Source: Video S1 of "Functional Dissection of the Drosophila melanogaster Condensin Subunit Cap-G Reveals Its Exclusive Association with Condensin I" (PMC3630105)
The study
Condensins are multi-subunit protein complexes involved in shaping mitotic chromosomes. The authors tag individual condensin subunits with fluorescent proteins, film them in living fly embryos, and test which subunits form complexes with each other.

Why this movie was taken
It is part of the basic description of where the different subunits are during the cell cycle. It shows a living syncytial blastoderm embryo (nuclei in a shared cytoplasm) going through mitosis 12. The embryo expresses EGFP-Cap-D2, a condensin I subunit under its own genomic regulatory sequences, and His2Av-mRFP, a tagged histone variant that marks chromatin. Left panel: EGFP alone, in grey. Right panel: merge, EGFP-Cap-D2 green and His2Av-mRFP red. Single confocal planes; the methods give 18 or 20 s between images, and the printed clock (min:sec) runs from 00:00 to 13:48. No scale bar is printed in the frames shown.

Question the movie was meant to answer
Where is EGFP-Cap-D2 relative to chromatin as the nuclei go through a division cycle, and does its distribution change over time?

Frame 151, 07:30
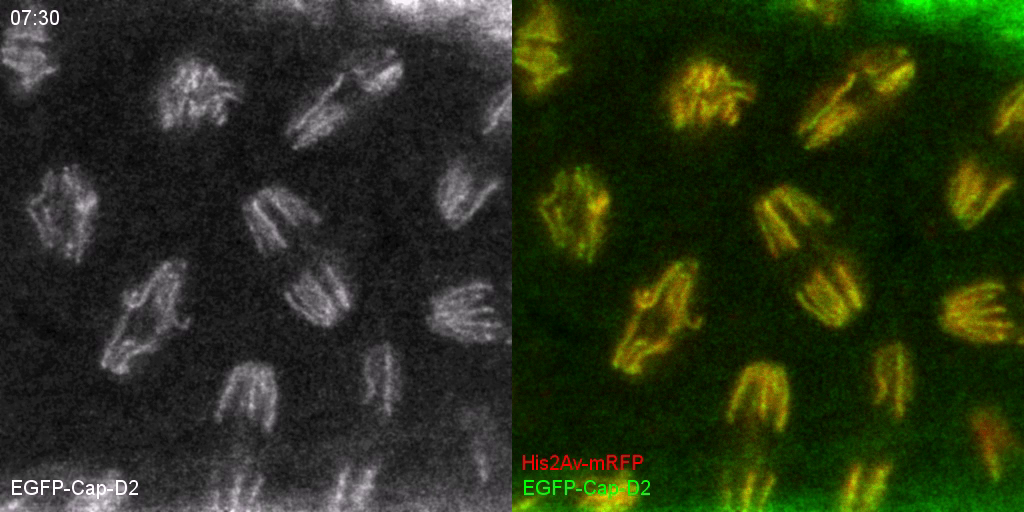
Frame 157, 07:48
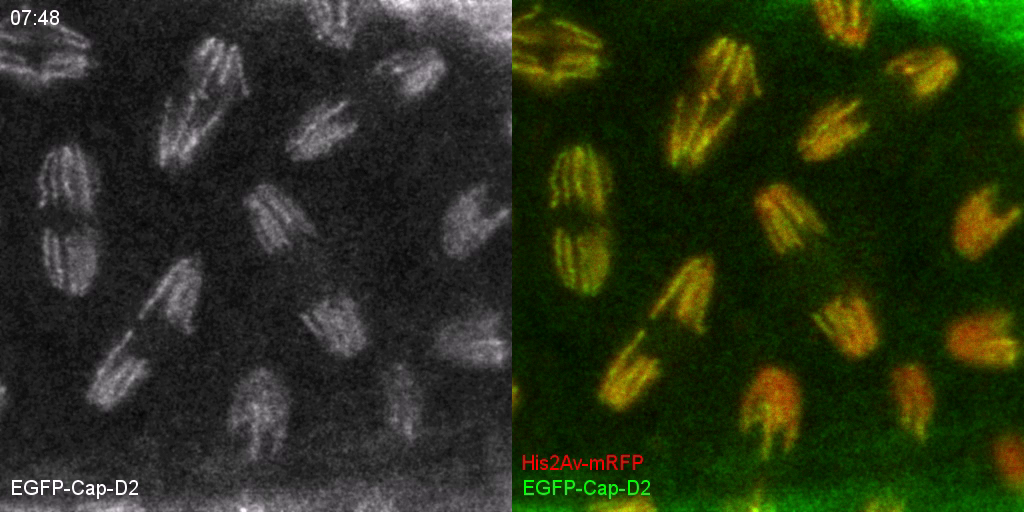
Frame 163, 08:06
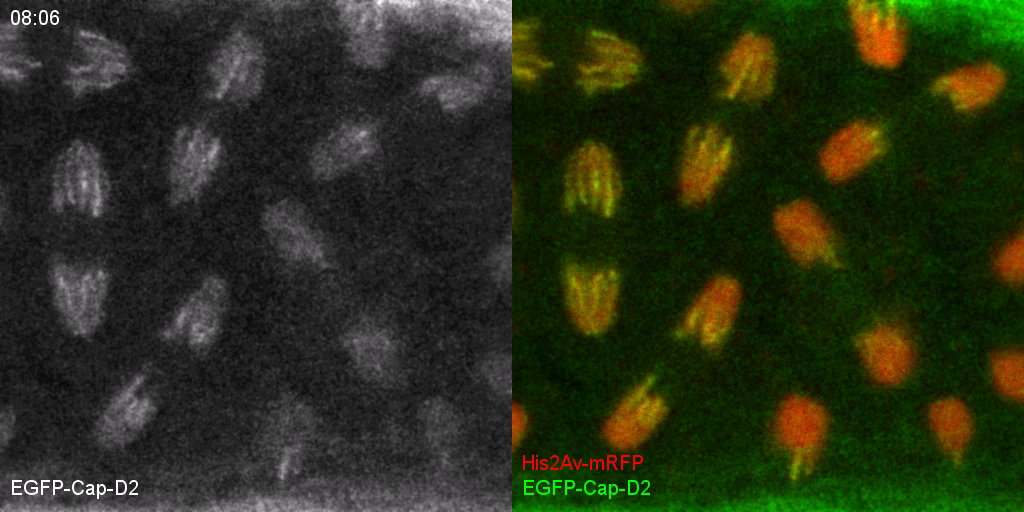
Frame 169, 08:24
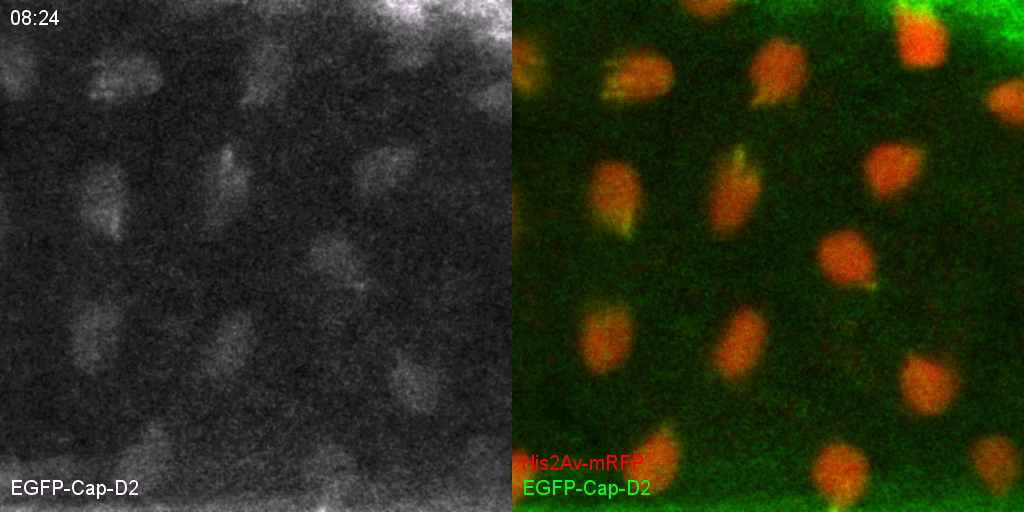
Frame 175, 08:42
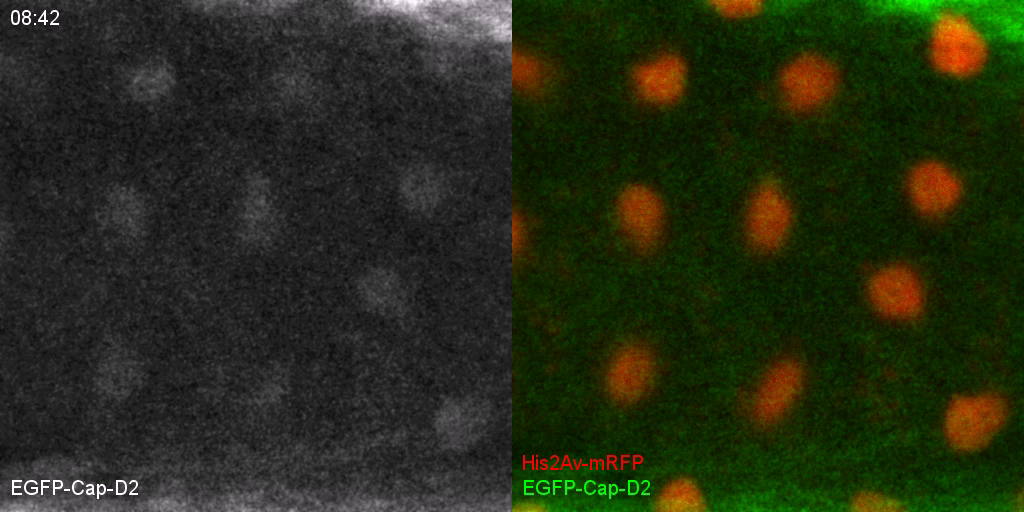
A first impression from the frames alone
Cap-D2 leaves anaphase chromosomes from the poleward side, and trailing arm tips lose it last. At 07:48-08:06 the main chromatin masses have lost most Cap-D2 relative to His2Av, while the tips facing the midzone stay Cap-D2-rich. Laggards show the same pattern about 18-36 s later, so the gradient tracks progress through anaphase and not one place in the field. Inference: unloading may follow a spatial cue such as a midzone kinase gradient or pole-side phosphatase, or arms under tension or still entangled may hold condensin longer. The background does not predict within-chromosome order.

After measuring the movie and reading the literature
Condensin leaves separating chromosomes from the pole side
As fly embryo chromosomes are pulled apart, the condensin I protein that shapes them drops first in the pole-facing chromatin and lingers for one or two 18-second images on the parts trailing towards the middle of the spindle.

What is not tested comes first: nothing here perturbs a kinase, marks centromeres or telomeres during anaphase, or images volumes. The order of condensin loss is seen; its cause is not.

When sister chromatids separate, condensin I must come off so daughter nuclei can form. The source paper says when (late anaphase/early telophase) but not where it starts. In Video S1 it starts at the pole side. At 08:06, Cap-D2 relative to His2Av is higher at the midzone-facing end in 12 of 13 sets, 7 of 8 divisions, one embryo, and at 08:24 in 9 of 9 usable sets. The first reader dated it slightly early: at 07:48 only 7 of 12 sets show it (p=0.30), the most advanced ones, such as the two lower sets.

It is unlikely to be optical. Sets at the start of anaphase are pole-high (0 of 4 at 07:12), absolute EGFP is tip-high as well at 08:06, and changing threshold or background does not alter the count. Pixels of equal histone signal agree in 14 of 17 sets. The sideways placebo is clean in the key frames but not everywhere, and the profile is not perfectly monotonic.

Other tags repeat it. SMC2: 0 of 9 sets early, then 12 of 12. Cap-G: 4 of 10, then 6 of 10 (not significant), then 7 of 8. Cap-G NM, in one later-stage cell, steepens during release but was already tip-biased before it. Cap-G C, which does not assemble into condensin, tends to be brighter at the pole end as it arrives in late anaphase (4 of 4 sets, one only marginally), but without a histone channel this is a hint only.

Both place and time matter: near the midplane condensin is largely held while far chromatin loses it, yet that far chromatin was loaded shortly before. This fits a mitotic-exit signal reaching pole-side chromatin first, as in the Aurora B-Cdk1 work that names condensin I as a substrate (PMC6706241). It fits centromere-first release or pole-first nuclear reassembly too, because in anaphase the centromere leads and the arm trails, and the two distances are collinear here. Tension or entanglement was not scored.

The paper does not report it: Figs 1-3, S2, S3, S5, S7 and S8 show whole-nucleus curves, stills or loading only. I found no earlier report of this order, but Afonso et al. 2014 was not available to open. I rate it a real, repeatable instance of graded mitotic exit, in one embryo per tag. Decisive tests: centromere and telomere markers in volumes, acentric or ring chromosomes, and acute Aurora B inhibition in anaphase.

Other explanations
1. Optical or ratio artefact, about 7% overall. Against: the same movies are level or pole-high one or two images earlier (S1 0/4 at 145, S2 0/9 at 163), absolute EGFP is tip-high too, two background choices and three thresholds agree, matched-histone pixels agree. For: single planes, display-processed video, soluble EGFP near thin tips not fully removable, imperfect transverse placebo in S2 and S3.
The following are conditional on the order being real.
2. Centromere-first, chromosome-intrinsic order, about 25%. For: centromeres lead in anaphase (established knowledge), so this predicts the same picture; Cap-G also loads first near centromeres (Fig 3B, S7). Against: no direct evidence on release; those data end before anaphase.
3. Pole-first nuclear envelope/import or chromatin change, about 20%. For: Cap-G C, with nuclear import signals, is brighter at the pole end in 4 of 4 sets from 2 divisions at frame 217, but weakly in one (tip/pole .48, .75, .35, .93) and .90 in that set at 223. Against: unnormalised, so denser polar chromatin alone could give it.
4. Tension or entanglement on trailing arms, about 10%. For: the pair D bridge at 157 is Cap-D2-rich by eye. Untested: I did not score bridges set by set.

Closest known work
Nearest opened: PMC6706241 (passages), Drosophila S2 and human anaphase. A midzone Aurora B gradient sustains Cdk1/Cyclin B; as chromosomes move away PP1/PP2A dephosphorylate substrates 'e.g. Lamin B and Condensin I'. Same: fly mitotic exit graded along the spindle, condensin I named. Left as new: a measured order of condensin loss within each daughter chromatid set, in embryos, for several subunits. It cites Afonso et al. 2014, which my searches did not return and I did not open; it may already show something similar.
PMC10040841 (passages): review of anaphase Aurora gradients and a speculative pole phosphatase gradient; no match for condensin.
PMC6028534 (passages): human CAP-D2 falls rapidly by telophase; no axial order in passages read.
PMC5451211 (passages): forced condensin I removal in fly embryos; different question.
Abstract only: PMC3480639 (Repo-Man/PP1 on anaphase chromatin), PMC8595645 (Aurora B gradient and kinetochores), PMC10662949 (condensin at yeast telomeres).
Memory lead, untested: Su et al. 1998, localised mitotic-exit dephosphorylation in syncytial fly embryos.

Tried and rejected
Field-wide gradient at 07:48: not supported (7/12 sets, p=0.30). Fixed-distance ruler as sole rule: excluded. Separating midzone distance from pole distance: failed, collinear. Channel shift: 0 px in three frames, 1 px in one S3 frame. Background and threshold sensitivity: six runs, same result. Early-anaphase negative control: flat or pole-high in S1-S3, but not in S5. Transverse placebo: clean at S1 163 and S2 175, noisier elsewhere. A travelling front versus uniformly faster loss at one end was not tested. Ten literature searches (13, 17, 18, 20, 21, 26, 27, 32, 33, 34) found no report of axial order of condensin release. A check failed on an import; part of a check output was cut off and its missing checks were rerun in checks.

